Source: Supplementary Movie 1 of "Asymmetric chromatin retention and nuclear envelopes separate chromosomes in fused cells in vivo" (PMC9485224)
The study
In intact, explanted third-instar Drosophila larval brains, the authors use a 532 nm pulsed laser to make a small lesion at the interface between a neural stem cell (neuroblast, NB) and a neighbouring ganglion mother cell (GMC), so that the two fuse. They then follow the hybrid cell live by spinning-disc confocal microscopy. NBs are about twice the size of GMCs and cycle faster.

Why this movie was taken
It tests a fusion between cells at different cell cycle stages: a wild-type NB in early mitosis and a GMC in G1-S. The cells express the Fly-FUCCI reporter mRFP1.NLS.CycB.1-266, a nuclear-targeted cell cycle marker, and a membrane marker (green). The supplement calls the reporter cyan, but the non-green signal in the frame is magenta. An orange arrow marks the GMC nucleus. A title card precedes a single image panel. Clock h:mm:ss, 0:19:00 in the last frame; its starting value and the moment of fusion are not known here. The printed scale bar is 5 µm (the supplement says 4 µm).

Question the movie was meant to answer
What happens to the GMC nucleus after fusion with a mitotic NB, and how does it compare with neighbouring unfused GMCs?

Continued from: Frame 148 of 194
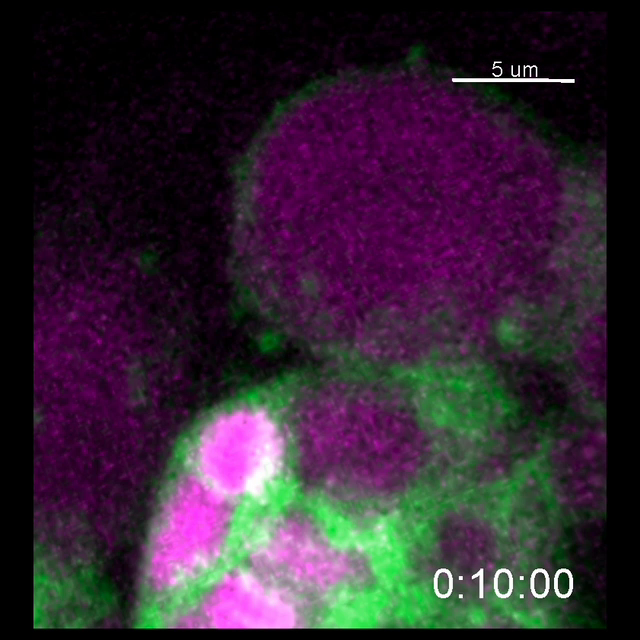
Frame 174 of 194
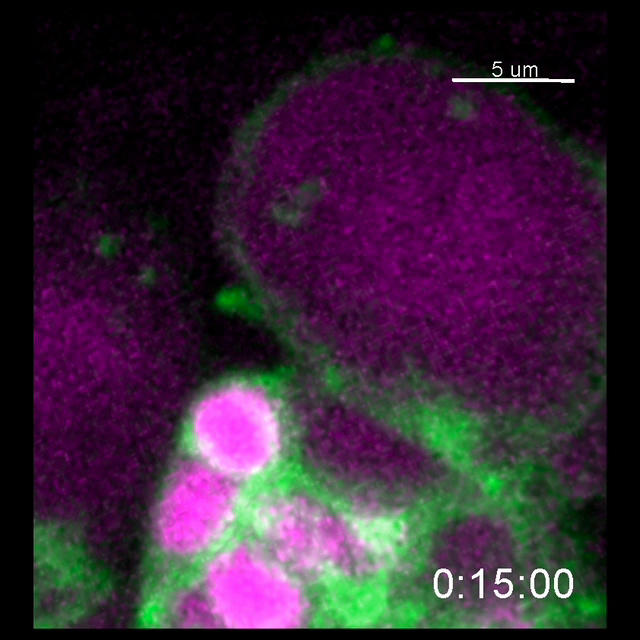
The apical cell is apparently leaving mitosis, rebuilding a nucleus that again imports the CycB.1-266 reporter. From 0:11:00 a rounded zone becomes richer in reporter while the surrounding cytoplasm does not gain, and by 0:12:00-0:14:00 it is nearly one and a half times as bright as its surroundings. It widens from about 5 µm to 6-7 µm by 0:15:00. The mitotic hybrid at 0:04:00 had no such contrast, and the weaker central enrichment at clock zero was broader. In unfused fly neuroblasts the nuclear barrier returns in late telophase and the new nucleus grows until about eight minutes after anaphase onset (PMC8491657), which fits cell elongation at 0:05:00. The edge is soft, so the envelope may still be leaky or lie partly out of plane.

This makes the earlier basal furrow very probably a real asymmetric division. The compartment below is squeezed from an oval into a wedge as the apical cell bulges against it, and its reporter declines modestly. The apical cell extends beyond the imaged field, so its widening cannot be measured fully; relaxation of mitotic rounding or a plane nearer its equator could explain it.

One importing zone is seen, so GMC chromatin may be inside it, in the daughter or out of plane. The unfused GMC nuclei stay bright and sharply bounded.

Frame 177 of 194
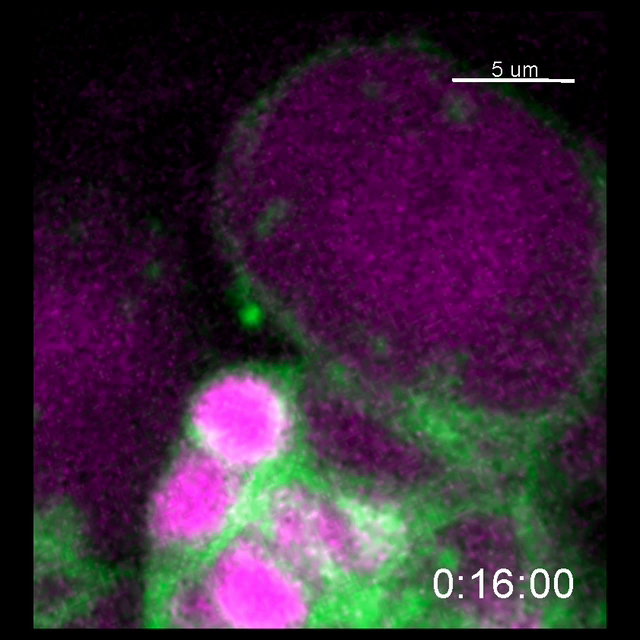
The apical cell still appears to be in early interphase, with CycB.1-266 reporter enriched in a rounded zone about 7 µm wide that is nearly 1.4 times as bright as the cytoplasm around it. The contrast has now lasted several minutes, which favours a nucleus that keeps importing over a passing change of plane, although its edge remains soft. Cytoplasmic reporter is not falling further, so any remaining APC/C-driven destruction is slow or balanced.

Its basal side is changing shape: a membrane-richer, reporter-poor indentation sets off a rounded lobe about 5 µm wide, continuous with the main cell through a wide connection. With a nucleus apparently re-formed, a second furrow is unlikely. Soft cortex pressed by neighbours, or peripheral organelles, explains it better. The far side of the cell also becomes better outlined as the tissue or focal plane shifts.

The probably unfused GMC nuclei move slightly but keep concentrated reporter within clear borders, in continued contrast with the GMC nucleus lost in the hybrid.

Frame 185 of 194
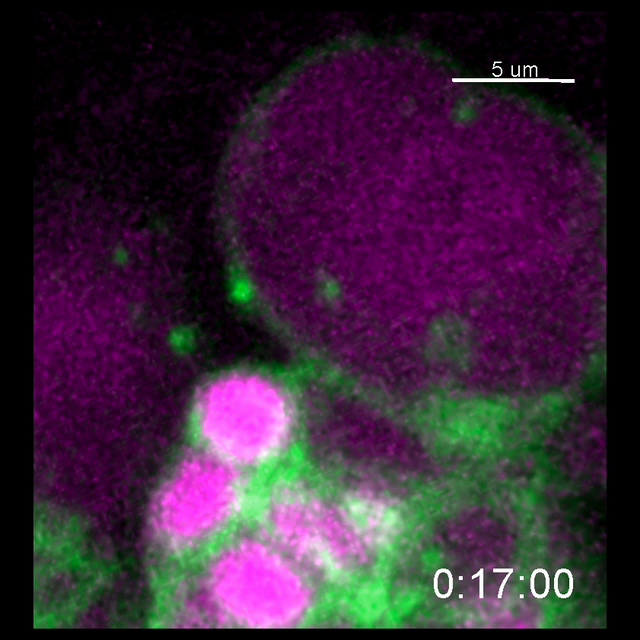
The apical cell keeps its rounded nuclear reporter zone, still about 1.3 times as bright as the surrounding cytoplasm, so it probably remains in early interphase. The slightly lower contrast than a few minutes ago may reflect a different optical section or slow reporter destruction in G1; one time point cannot separate them.

The basal indentation smooths out within one minute, leaving a continuous, rather flat edge where the lobe had bulged, with dense membrane signal outside it. A contracting furrow should have deepened, so this was more likely soft cortex pressed by neighbours or a shifted plane. A faint, round membrane-marked patch about 2 µm across appears near the base. It does not concentrate reporter, so it is unlikely to be a second, re-formed GMC nucleus; a vesicle or organelle cluster is more plausible, and it may simply have entered focus.

The probably unfused GMC nuclei stay bright and bounded.

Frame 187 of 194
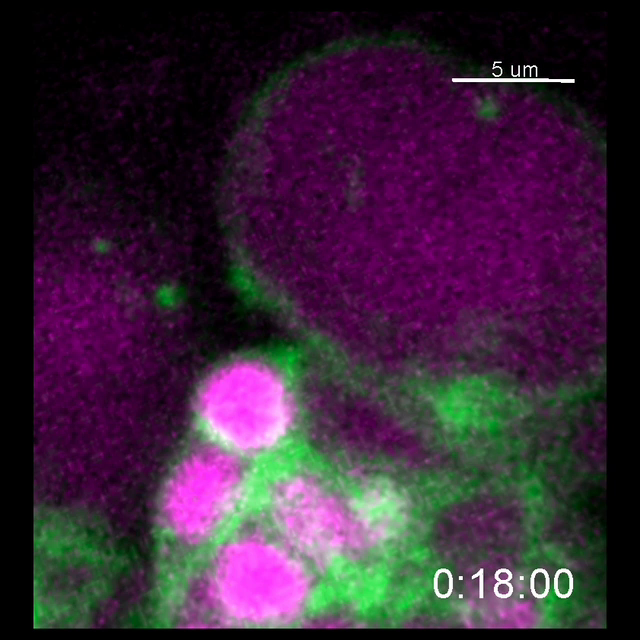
The apical cell shows no further step: its broad, rounded CycB.1-266 enrichment persists at 0:18:00, about as strong as a minute earlier, with no new furrow. Elongation near 0:05:00 followed by nuclear import about six minutes later is close to the schedule of an unfused fly neuroblast, so the added GMC nucleus has apparently not held this cell in a long checkpoint arrest. The fusion time and the moment the neuroblast's own envelope opened are unknown, so a shorter delay cannot be excluded.

A large neighbouring cell, moving further into view, also has a central reporter zone well above its surrounding cytoplasm. This is how a low-reporter interphase nucleus looks in a large cell here, and the apical cell's zone resembles it.

The round membrane patch near the base is gone after one minute and a faint streak appears elsewhere inside the cell, which suits mobile vesicles or a shifted plane and weighs further against a re-formed GMC nucleus. The probably unfused GMC nuclei move only about half a micrometre and keep concentrated reporter, so their envelopes remain closed.

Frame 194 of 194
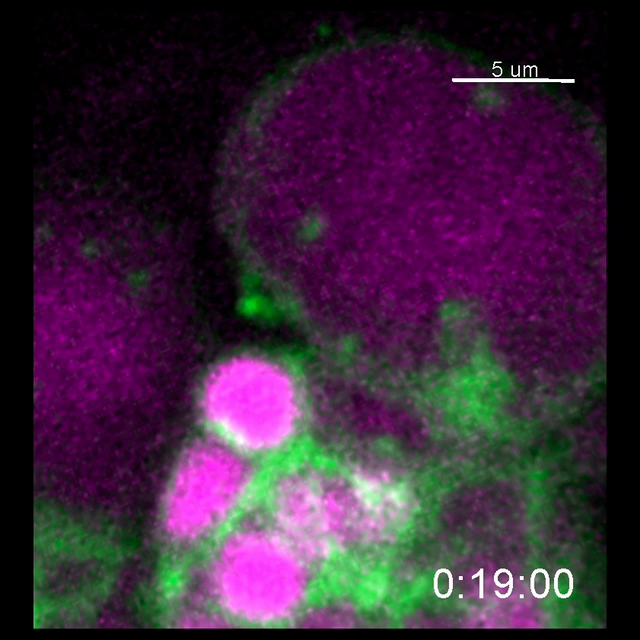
The apical cell ends the movie apparently in early interphase: at 0:19:00 its central CycB.1-266 zone is still about 1.4 times as bright as the cytoplasm, as expected of a re-formed nucleus with modest reporter. A membrane-marked projection now reaches about 3 µm into it from the basal side, near the wedge-shaped probable daughter. It could be cortex folding inward, an organelle cluster or material left at the division site; with one time point its identity is open.

Three probably unfused GMC nuclei remain bright and sharply bounded. A paler one becomes patchier and mixed with membrane signal, from tilt, overlap or possibly its own envelope changing, so "all bounded" no longer fits.

The best-supported outcome is that the fused GMC nucleus lost its reporter within about four minutes while bright neighbours kept theirs, and that the hybrid then very probably divided asymmetrically and rebuilt a nucleus in its large product. This suggests mitotic neuroblast cytoplasm opened the GMC envelope early and did not stop the division, although chromosome condensation and the fate of the GMC chromatin remain unseen.

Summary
A neuroblast and its GMC daughter normally keep separate cytoplasms and run separate cell cycles; laser-induced fusion apparently exposes a G1-S nucleus to mitotic cytoplasm. From 0:00:00 the neuroblast holds the CycB.1-266 reporter diffusely, as expected after its own envelope has opened, while the GMC nucleus concentrates it. By 0:01:00 that nucleus lies rounder and still bright within the shared outline. It dims at 0:02:00, is a faint patch at 0:03:00 and is gone by 0:04:00, while nearby, probably unfused GMC nuclei stay bright. The likeliest process is envelope opening by neuroblast Cdk1-cyclin B, letting the reporter leak into a much larger volume. The hybrid then elongates at 0:05:00, narrows basally at 0:06:00-0:07:00 and by 0:08:00 is separated from a compartment 4-5 µm wide, very probably an asymmetric division. Its reporter falls by about a fifth from 0:04:00 to 0:08:00. From 0:10:00-0:11:00 a rounded zone, growing from about 5 to 7 µm, regains reporter in the large apical cell and persists to 0:19:00, as a re-formed importing nucleus would.

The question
After apparent fusion, the GMC nucleus loses its concentrated reporter within about four minutes (frame 87 at 0:01:00, frame 93 at 0:03:00, frame 98 at 0:04:00). Bright, probably unfused GMC nuclei keep theirs to 0:19:00 (frames 129, 148, 194). This contrast is clear and supports premature envelope opening, hence mitotic entry imposed by neuroblast cytoplasm. The hybrid's own reporter is steady over those four minutes, which argues against bleaching and APC/C destruction as the cause. The hybrid then very probably divides (frames 124, 137, 139) and its large product re-forms a nucleus (frames 161, 174, 194). One optical plane in moving tissue cannot exclude the GMC nucleus leaving focus, however, and without DNA or lamin markers the movie does not show chromosome condensation, spindle attachment or which nucleus receives the GMC chromatin.

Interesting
The GMC nucleus stays bright after joining the neuroblast's outline, then empties over about two minutes. A G1-S envelope might need time for kinase activity to build up or for pores to disassemble. Confidence in the delay is low to moderate, because the fusion time is unknown and the signal is saturated at first. Faster, unsaturated imaging with pore and lamin markers, with and without Cdk1 inhibition, could test it.

The hybrid goes from elongation to nuclear import in about six minutes, near the published schedule for unfused neuroblasts, where the envelope seals about 200 s after anaphase onset and the nucleus stops growing by about 480 s (PMC8491657). Chromosomes from an unprepared G1-S nucleus might escape the spindle checkpoint or attach well enough to satisfy it. Confidence is moderate that there is no long arrest, low on the reason. Histone, kinetochore and tubulin imaging, with *mad2* mutants and lesioned but unfused controls, would help.

The reporter falls only partly at division and then re-enters the apical nucleus. Extra reporter from the GMC, or protein already past the reach of APC/C, might outlast mitotic exit. Confidence is low, because the plane shifts at 0:05:00-0:06:00. Z-stacks summing total reporter through division in fused and unfused neuroblasts would test this.

